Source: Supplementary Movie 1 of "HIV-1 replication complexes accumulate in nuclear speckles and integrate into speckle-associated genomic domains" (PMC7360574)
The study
The authors image fluorescently labelled HIV-1 in human primary monocyte-derived macrophages, T cells and cell lines, to study how viral replication complexes reach the nucleus and behave inside it.

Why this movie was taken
It is a live-cell example of early infection in a macrophage. The virus is VSV-G-pseudotyped HIV-1 (HIVeGFP), at a multiplicity of infection of 0.5. Green is integrase-mNeonGreen, marking viral replication complexes; red is CypA-DsRed, a marker of the viral capsid protein; blue is SNAP-Lamin, marking the nuclear envelope. A spot with both green and red can look yellow or white. The related figure gives confocal stacks of 15 planes, 90 s per frame, between 0.5 and 8 h. A clock is printed in at least some frames; the last reads 7h 31min 12sec. Scale bar 10 µm. Text, arrowheads and particle tracks were added by the authors; some images may be held or repeated. It is not certain whether the printed word "Merge" names an event or a channel overlay.

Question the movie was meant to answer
How do the position and the green and red signals of individual virus particles change over time, at and inside the nucleus?

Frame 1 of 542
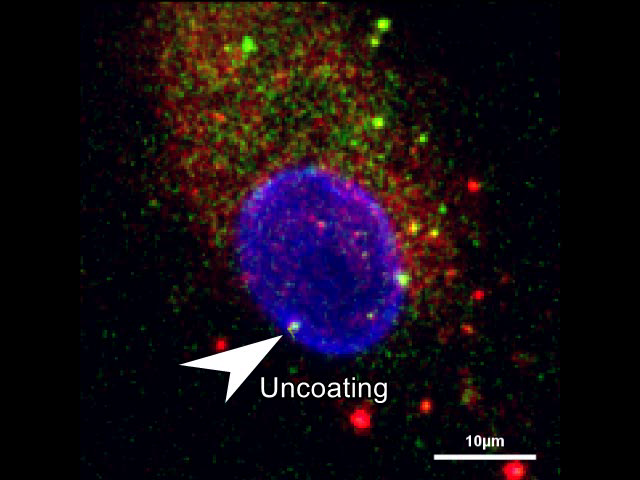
This is a human macrophage, a cell that rarely divides, so HIV-1 must carry its genome through nuclear pores in an intact envelope rather than wait for mitosis. From other work, VSV-G brings virus in by endocytosis and fusion. The released capsid then shelters the RNA, reverse transcriptase and integrase as DNA is made, travels to the nucleus and docks at pores. Where the capsid comes apart is disputed. Integrase-mNeonGreen follows the replication complex, while CypA-DsRed binds the capsid lattice tightly, so its loss from a spot that keeps integrase would report loss of capsid protein.

Here the lamin-lined nucleus is smooth and oval, and complexes lie in the cytoplasm beside it, some carrying both markers. Two bright integrase spots sit at the nuclear rim, one of them marked by the authors, with a short track behind it. Such spots are probably docked at the envelope, though a projected stack could place a particle above or below the nucleus. Spots with CypA-DsRed alone may be particles lacking labelled integrase, or cellular aggregates. "Uncoating" is the authors' reading; one frame cannot show a loss of signal, and without a visible clock this may not be the earliest time point.

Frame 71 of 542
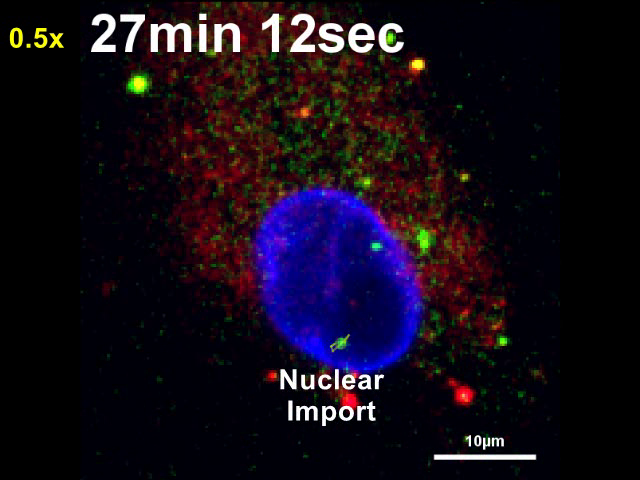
The marked replication complex appears to lose CypA-DsRed at the nuclear envelope and then move inward, keeping its integrase. It carried traces of both markers at the start, but by about 1.5 min it looks mostly integrase only, while other CypA-DsRed spots stay bright, so bleaching alone is unlikely. It stays at the lamin rim until at least 14 min, and by 27 min it lies roughly 1–2 µm inside. That pause followed by a short step suits docking at a pore and then passage through it, though a particle above or below the nucleus could look similar.

The authors read the CypA-DsRed loss as uncoating. Displacement of CypA-DsRed by pore proteins, leaving the capsid lattice largely in place, is an alternative; other work has found near-intact capsids inside nuclei.

Other integrase spots within the nuclear outline, mostly lacking CypA-DsRed, change position too much to follow as single particles. The clock shows that the movie opens near time zero of imaging.

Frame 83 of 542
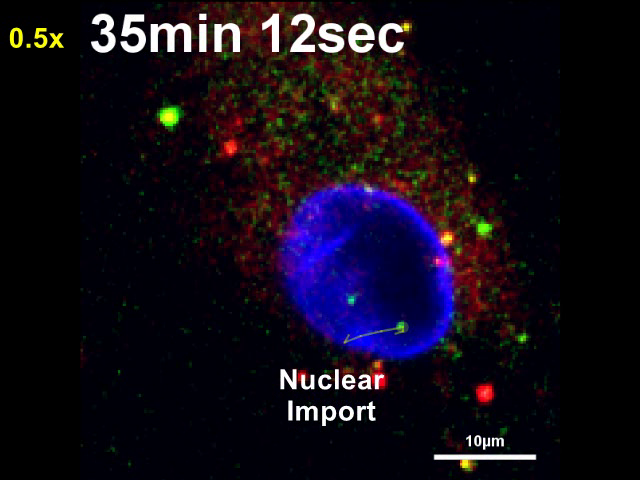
The marked replication complex has now left the nuclear periphery and moved further into the nucleus. It stays close to its entry site until about 30 min, then shifts by 35 min to lie roughly 3 µm from the nearest lamin. The nucleus itself drifts about 3 µm the same way, so only about half of the 6 µm track is movement within the nucleus, and nuclear rotation could account for some of that. The complex keeps its integrase with no clear CypA-DsRed, and its growing distance from the rim strengthens the case for import. In other work, CPSF6 binds capsid and releases complexes from pores toward nuclear speckles; that may be happening here, but neither is labelled.

Spots carrying CypA-DsRed, at least one with integrase too, lie at the lamin rim, probably complexes arriving at the envelope. Another integrase spot lies within the nuclear outline, but it cannot be traced to an earlier particle.

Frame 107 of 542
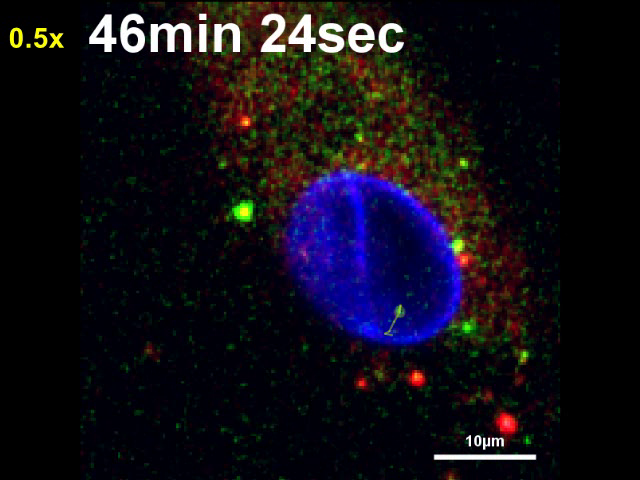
The marked replication complex has stopped moving inward and now stays in the same outer zone of the nucleus. It drifts back to roughly 2 µm from the lamin by 42–43 min, then returns to about 3 µm by 46 min, while the nearby rim shifts in the same direction, so little of its latest step is movement within the nucleus. This fits a complex held by chromatin or a nuclear compartment and carried along with it, though neither is labelled. It still shows no clear CypA-DsRed, and its integrase looks fainter around 42–43 min, perhaps from a change in depth.

A sharp lamin line develops across the nucleus by 43 min, probably an envelope fold, so nuclear reshaping also complicates tracking.

Another complex stays at the far nuclear pole from 35 to 43 min, as docking would predict, then is barely visible. The unmarked integrase spot shifts by several micrometres and is gone by 46 min; if it is one particle, it may lie above or below the nucleus.

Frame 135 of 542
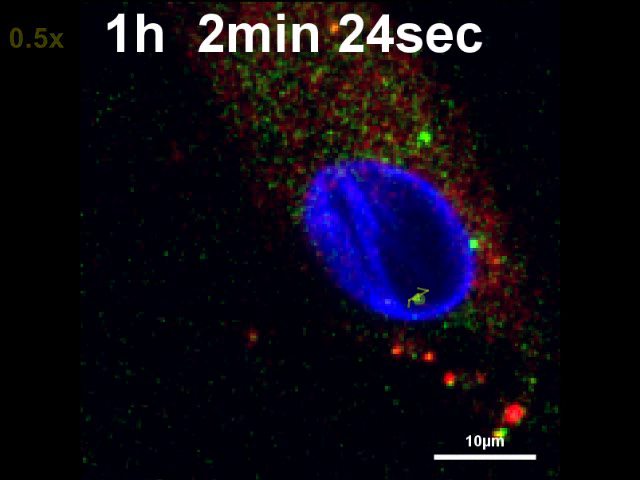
The marked replication complex stays confined in the outer nucleus. Its path folds back on itself, and by 1 h 2 min it lies about 2 µm from the nearest lamin, down from 3 µm. The nucleus drifts 2 µm or so the same way, leaving under about 1 µm of net movement relative to the nucleus. Tethering to chromatin or a nuclear compartment probably explains this. It regains no clear CypA-DsRed, while cytoplasmic spots remain bright.

A larger particle carrying both markers approaches the opposite rim from about 4 µm away, touches it near 53 min and overlaps the nucleus by 56 min. A dimmer spot farther along at 59 min may be the same particle. Without the rim pause seen earlier, passage above or below the nucleus, perhaps in an endosome, is likelier than import. An integrase spot keeps reappearing at the side rim from 53 min, as docking would predict.

The lamin fold lengthens and doubles, probably as cytoskeletal forces deform the nucleus.

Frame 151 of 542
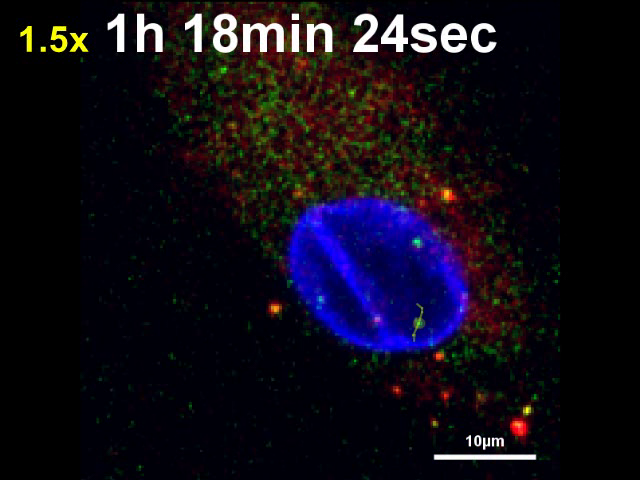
The marked replication complex is being carried with the nucleus rather than moving through it. The nucleus shifts nearly 4 µm and turns by roughly 10–15°, while the complex shifts about 2.5 µm and remains roughly 2 µm from the nearest lamin. Rotation alone can account for most of the remaining 1.5 µm or so, which strengthens the case for tethering, probably to chromatin or a nuclear compartment. It still shows no clear CypA-DsRed.

The integrase spot at the side rim lies about 3 µm farther along at 1 h 5 min and is gone by 1 h 9 min, so the docking I suggested earlier is now doubtful. It may have slid past, or different particles may have touched the rim. By 1 h 18 min two other integrase spots without obvious CypA-DsRed lie within the nuclear outline. The authors' description places the entry of a second complex at 1 h 15 min 48 s, close to when these spots appear. One may have been faintly present since 1 h 12 min, but it is not evident at 1 h 15 min and neither can be traced through the envelope, so import remains possible rather than seen.

The lamin folds resolve into one straight, dominant crease, suggesting continued mechanical load on the nucleus.

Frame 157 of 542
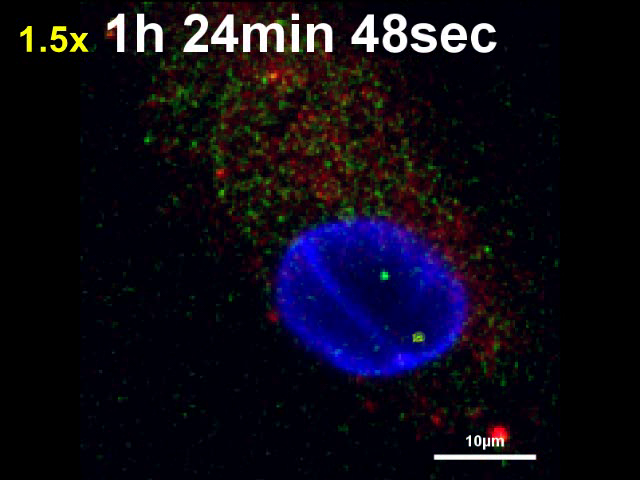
The marked replication complex is still being held in the outer nucleus. It moves about 1.5 µm while the nucleus drifts a little over 2 µm the same way, leaving it 2–3 µm from the nearest lamin. The remaining shift of about 1 µm could reflect nuclear reshaping, so tethering still fits. Its integrase persists, but the authors' marker now overlies it too closely to judge faint CypA-DsRed.

A bright integrase spot without obvious CypA-DsRed now lies about 5 µm inside the lamin outline. If it is the spot seen nearer the rim at 1 h 18 min, it has moved nearly 3 µm relative to the nucleus, but it is not evident at 1 h 21 min, so inward movement is unproven. A CypA-DsRed-rich particle touches the side rim at 1 h 21 min and is gone 3 min later, too briefly to indicate stable docking.

The nucleus briefly gains a second fold, then becomes broader and rounder as its main crease fades. Mechanical load is probably easing, although a focal shift could contribute.

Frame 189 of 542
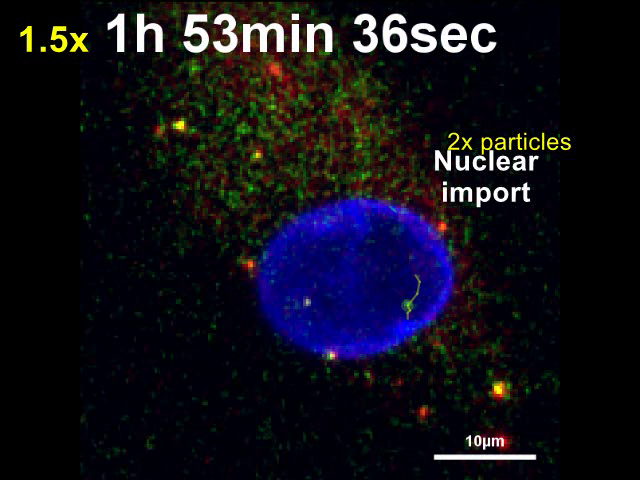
The first replication complex still rides in the outer nucleus, about 2–3 µm from the lamin. It shuttles by several micrometres, but after allowing for nuclear drift it ends only 1–2 µm from where it was. Between 1 h 44 and 1 h 54 min the nucleus's long axis swings, so rotation probably carries the complex along, again as tethering would predict.

The authors label uncoating from 1 h 34 to 1 h 41 min, while a bright, mainly integrase particle slides several micrometres along the opposite side rim. Its CypA-DsRed is clearest at 1 h 34 min and about half as strong at 1 h 37 and 1 h 41 min, while its integrase stays very bright. However, its CypA-DsRed was just as weak at 1 h 28–31 min, so the change could be fluctuation rather than lasting loss. It is gone by 1 h 44 min, and no clear integrase spot can be followed inward from it, so the import labelled now is not seen. Spots with both markers sit at that rim afterward.

A fainter spot, apparently carrying both markers, lies at the far pole at 1 h 34 min and well inside the outline by 1 h 54 min. If it is one particle, it may have entered with CypA-DsRed still bound, though passage above or below the nucleus remains possible. The isolated integrase spot disappears after 1 h 25 min, weakening the case for its import.

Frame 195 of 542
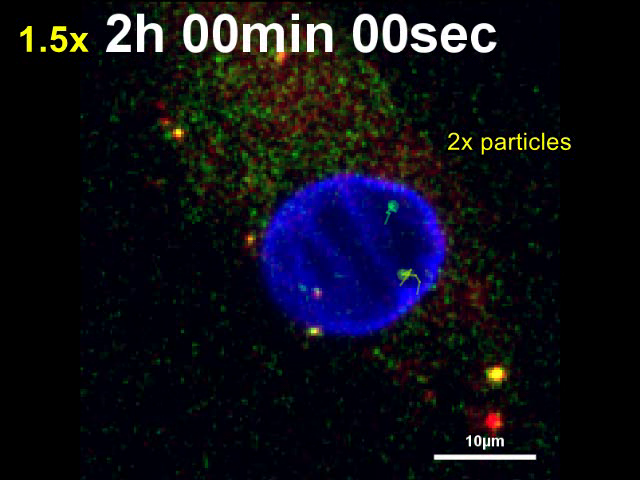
The authors now follow a second integrase-bearing complex within the nucleus. It lies about 2 µm inside the lamin with CypA-DsRed no higher than background, and moves less than 1 µm relative to the drifting nucleus, as tethering after import would predict. Its entry is not demonstrated: the CypA-DsRed-rich spot last seen at the side rim vanishes by 1 h 57 min, but that site is nearly 5 µm away. Nuclear rotation would have carried the integrase spot seen at 1 h 18 min to within about 2 µm of here, so it could be the same complex, but nothing clear links them over the last half hour. The first complex shifts toward the rim and back, ending within about 1 µm of its former nuclear position.

Near the far pole, CypA-DsRed-rich and integrase-only spots now lie 1.5–2 µm apart where one dual-marked spot lay. The CypA-DsRed-rich spot shows some integrase again by 2 h, so two particles are as likely as loss of capsid protein.

A dual-marked particle at the long rim apparently slides several micrometres back and forth, arguing against stable pore docking, whereas one beside the opposite pole keeps pace with the nucleus. Lamin folds return, suggesting renewed mechanical load.

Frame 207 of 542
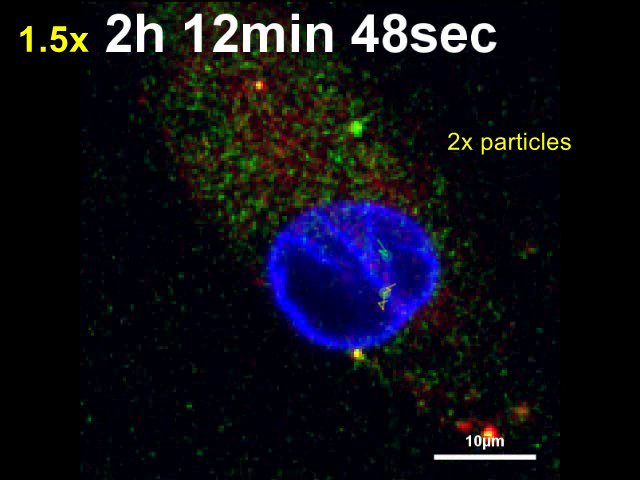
Both tracked replication complexes now lie deeper within the nuclear outline and closer together, their separation falling from about 7 to 4 µm. After allowing for nuclear drift, the second complex has shifted nearly 3 µm and the first about 2 µm. Both keep weak integrase without clear CypA-DsRed. This is more than tethering to a rigid nucleus would give, but the lamin folds sharpen and end beside them while the outline shrinks, so chromatin is probably being deformed with the complexes attached. Because a fold can bring lamina inward, distance from the outer rim may overstate their depth.

A dual-marked particle opposite the dense cytoplasm slides roughly 3 µm by 2 h 3 min, then holds just outside the lamin for nearly 10 min with both markers, consistent with docking but not import. The CypA-DsRed-rich spot within the outline fades by 2 h 3 min and is gone by 2 h 6 min, weakening its case for stable import. A bright integrase-only spot touches the rim at 2 h 3 min; a similar one lies well out in the cytoplasm at 2 h 13 min, so such spots need not be entering complexes.

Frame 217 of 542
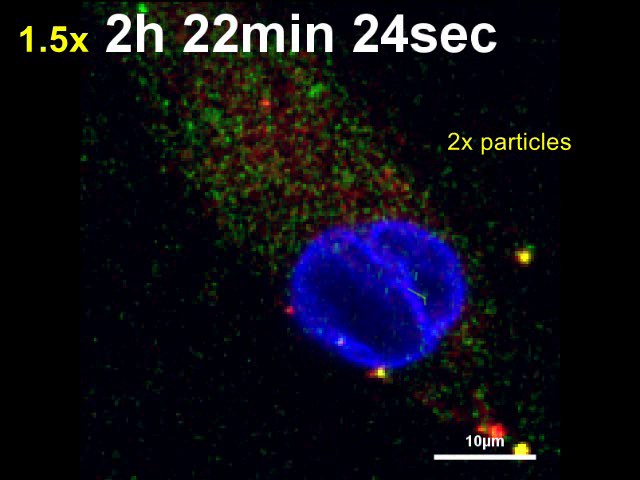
Both tracked replication complexes drop out of view as the nucleus deforms again. One still shows clear integrase beside its track at 2 h 16 min, while the other is already indistinct. By 2 h 19 min neither is convincing, so the remaining tracks cannot show where they are. The lamin folds merge into one strong crease beside them and the envelope briefly indents. The complexes have probably shifted in depth or become too faint to detect; dissolution or export is not shown.

The dual-marked particle outside the opposite rim moves nearly 3 µm with the drifting nucleus, keeping contact and both markers. Together with the earlier hold, that makes almost 20 min, strengthening the case for stable attachment, though not specifically to a pore. Farther along that rim, CypA-DsRed-rich spots appear just inside the lamin outline at 2 h 19 min, and a dual-marked spot lies about 1 µm inside by 2 h 22 min. It could be entering with CypA-DsRed still bound, but no crossing is seen, and it may lie above or below the nucleus.

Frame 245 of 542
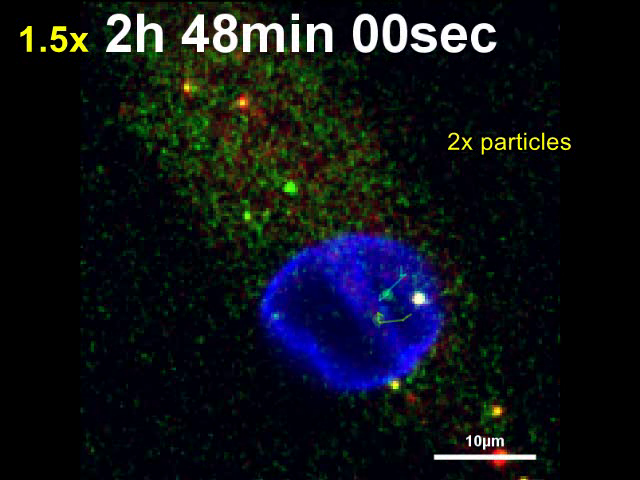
Both tracked replication complexes are back by 2 h 25 min, close to their former nuclear positions, so their earlier disappearance was probably a temporary detection loss, not dissolution or export. They stay in the nuclear lobe on one side of the crease. By 2 h 44 min each has shifted only about 1–1.5 µm relative to the nucleus, but in opposite senses, so they separate from just over 2 to nearly 5 µm. By 2 h 48 min they shift inward and lie about 2.5 µm apart. The crease softens into a broad band as this lobe reshapes, so deforming chromatin probably spreads them and brings them back. The second complex shows no CypA-DsRed above background and the first none that is clear.

A dual-marked particle lies at or just inside the lamin of this lobe from 2 h 30 to 2 h 45 min, keeping both markers. A brighter one comes in from the cytoplasm, reaches the rim at 2 h 38 min and by 2 h 44 min lies about 2 µm inside the outline, with both markers still strong. Neither loses CypA-DsRed, and the bright one shows no docking pause, so passage above or below the nucleus is at least as likely as import of an intact capsid.

The dual-marked spot at the opposite rim is still there, but ends about 4 µm farther along relative to the drifting nucleus. That weakens my case for stable attachment: it may be sliding, or another particle may have replaced it.

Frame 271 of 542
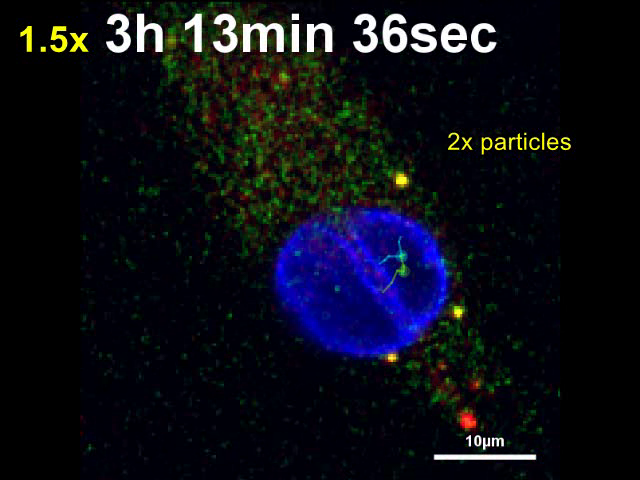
The two tracked replication complexes stay on the same side of the lamin crease and come closer together, their separation falling from about 2.5 to under 1.5 µm. The broad lamin band sharpens into a narrow fold by 2 h 57 min as they nearly overlap. After allowing for nuclear drift, each ends only about 1 µm from its position at 2 h 51 min, so deforming chromatin probably still moves them together. The track running outside the nucleus at 3 h is probably a linking error. The second complex, where it can be seen, shows no CypA-DsRed above background; the first complex's marker could hide a faint signal.

The bright dual-marked particle now argues against import. It dims at 2 h 57 min, reaches the rim by 3 h 4 min and apparently lies nearly 4 µm outside by 3 h 13 min, still with both markers. If this is one particle, it probably passed above or below the nucleus, perhaps in an endosome.

Another dual-marked particle approaches the same lobe and stays about 1 µm outside its lamin from 3 h 4 to 3 h 10 min, but is more than 2 µm away by 3 h 13 min. Such brief contact with CypA-DsRed retained does not show docking.

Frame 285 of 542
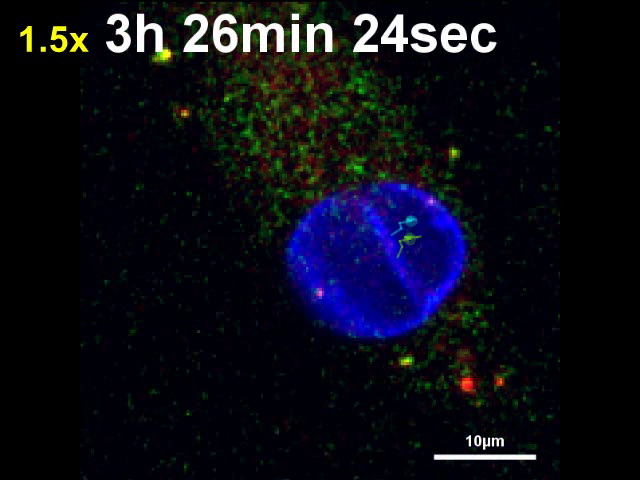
The two tracked replication complexes are still being carried by a nucleus under changing load. At 3 h 16–20 min the lamin crease doubles and squeezes their lobe, and they come to within about 1–1.5 µm of each other. As the folds soften by 3 h 26 min they separate to nearly 2 µm. Each ends only 1–1.5 µm from its former place after allowing for nuclear drift. Moving together and apart as the folds change supports attachment to deformable chromatin, though chromatin is unlabelled. The second complex still shows CypA-DsRed no higher than background, while the first complex's track marker could hide a faint signal.

The dual-marked particle beside this lobe stays about 2–3 µm outside and has left by 3 h 23 min, so docking is not supported. Other dual-marked particles come within about 1–2 µm of the lamin or touch it at 3 h 20–23 min, and one apparently lies about 3 µm outside by 3 h 26 min. A bright integrase spot beside the crease appears only at 3 h 23 min, while CypA-DsRed-rich spots within the outline shift by several micrometres. These brief appearances fit passage above or below the nucleus at least as well as import.

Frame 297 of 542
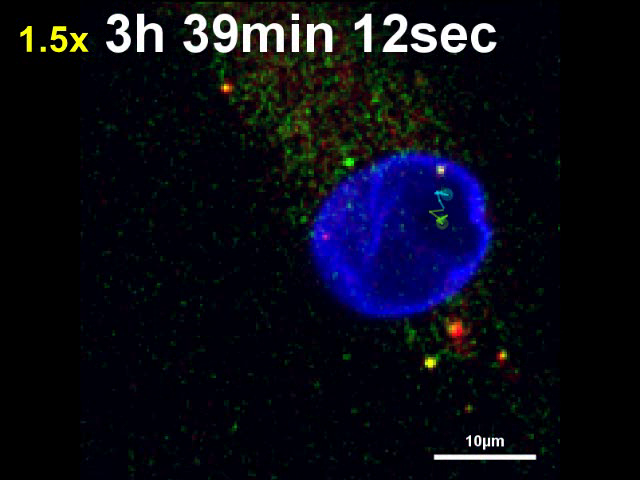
The two tracked replication complexes stay together in their nuclear region while the envelope remodels around them. The lamin crease sharpens until 3 h 33 min, then recedes toward the opposite side as their lobe widens. Their separation stays near 1.5–2 µm until 3 h 36 min and reaches nearly 3 µm by 3 h 39 min. The nucleus drifts about 3.5 µm, yet each complex ends only about 1 µm from its former nuclear position. Relaxing chromatin probably spreads its attached complexes apart, with little active travel by the virus. The second complex keeps integrase without CypA-DsRed above background; the first complex's marker still prevents a reliable reading.

A dual-marked particle appears within this lobe at 3 h 33 min, then lies at or about 1 µm inside the lamin outline. It could be docked or newly entered with capsid protein still bound, but no crossing is visible. An integrase spot touching the rim near the dense cytoplasm at 3 h 29 and 3 h 36 min lies just outside by 3 h 39 min, so rim contact alone again does not indicate import.

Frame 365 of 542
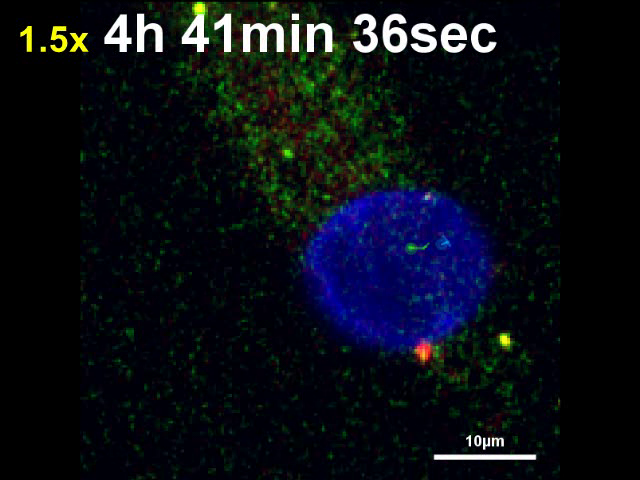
The two tracked replication complexes are still held within one nuclear region, but one now moves toward the nuclear interior more than drift explains. They close to about 1 µm as the lamin crease sharpens at 3 h 49 min, stay about 2 µm or less apart until 4 h 21 min, then separate to roughly 3 µm by 4 h 42 min, when the nucleus is rounder and its folds have faded. Relative to the nucleus, one ends about 1.5 µm and the other 2.5–3 µm from its former place. Chromatin spreading could do this, as could nuclear rotation or limited movement between compartments. The complex nearer the rim is unmarked at 4 h 34 min, so its path has a gap.

The dual-marked particle I suggested might be docked or newly imported is still there at 3 h 42 min but gone by 3 h 49 min. From 4 h 14 to 4 h 34 min a faint dual-marked spot keeps within about 1 µm of the lamin outline, on its inner side and beside a fold, without losing CypA-DsRed. It is gone by 4 h 38 min, and a similar spot lies about 4 µm along the rim at 4 h 42 min. A hold of 20 min could be docking, but no entry follows, and sliding over the nucleus remains possible. A large CypA-DsRed-rich particle reaches the opposite rim with its signal intact, partly because the nucleus drifts toward it.

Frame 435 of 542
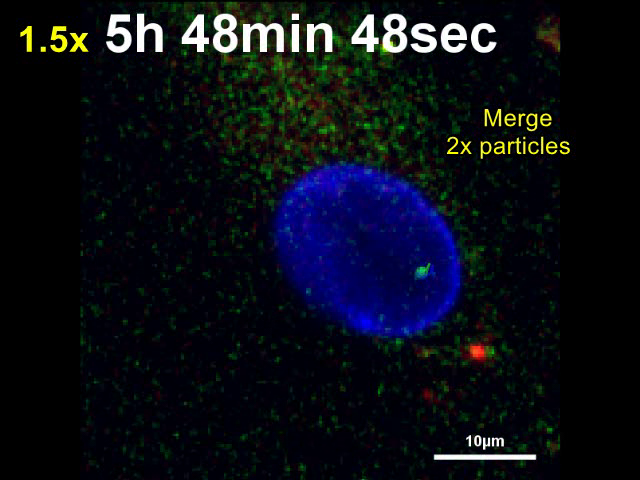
The two replication complexes come together inside the nucleus. Their separation falls from about 3 µm to roughly 2.5 µm at 5 h 17 min, 1 µm at 5 h 36 min and full overlap now, about 3–3.5 µm from the nearest lamin. Nuclear rotation of at least 30°, judged from a lamin-rich patch, could account for the outer complex's path since 4 h 54 min, but the deeper one also moves roughly 4 µm outward to join it. The fold has faded by 5 h 4 min, so squeezing by a crease, my earlier explanation, is less sufficient here. In other work, nuclear complexes cluster with CPSF6 at speckles in macrophages (PMC7780146; PMC12811339), which may be happening here. "Merge" appears as they overlap, and the authors' companion movie numbers its mergers the same way, so it names this event, though stacking in depth remains possible. No CypA-DsRed is evident.

The large CypA-DsRed-rich particle stays at the rim until 5 h 4 min, then lies 4–5 µm outside with its signal intact, so prolonged contact did not lead to import. In HeLa-derived cells, cores that dock for hours without losing CypA-DsRed likewise fail to enter and return to the cytoplasm (PMC7693591). Bright dual-marked particles lie within the outline at 4 h 54 and 4 h 58 min, but by 5 h 1 min one lies just outside the rim with both markers intact, so they probably passed above or below the nucleus.

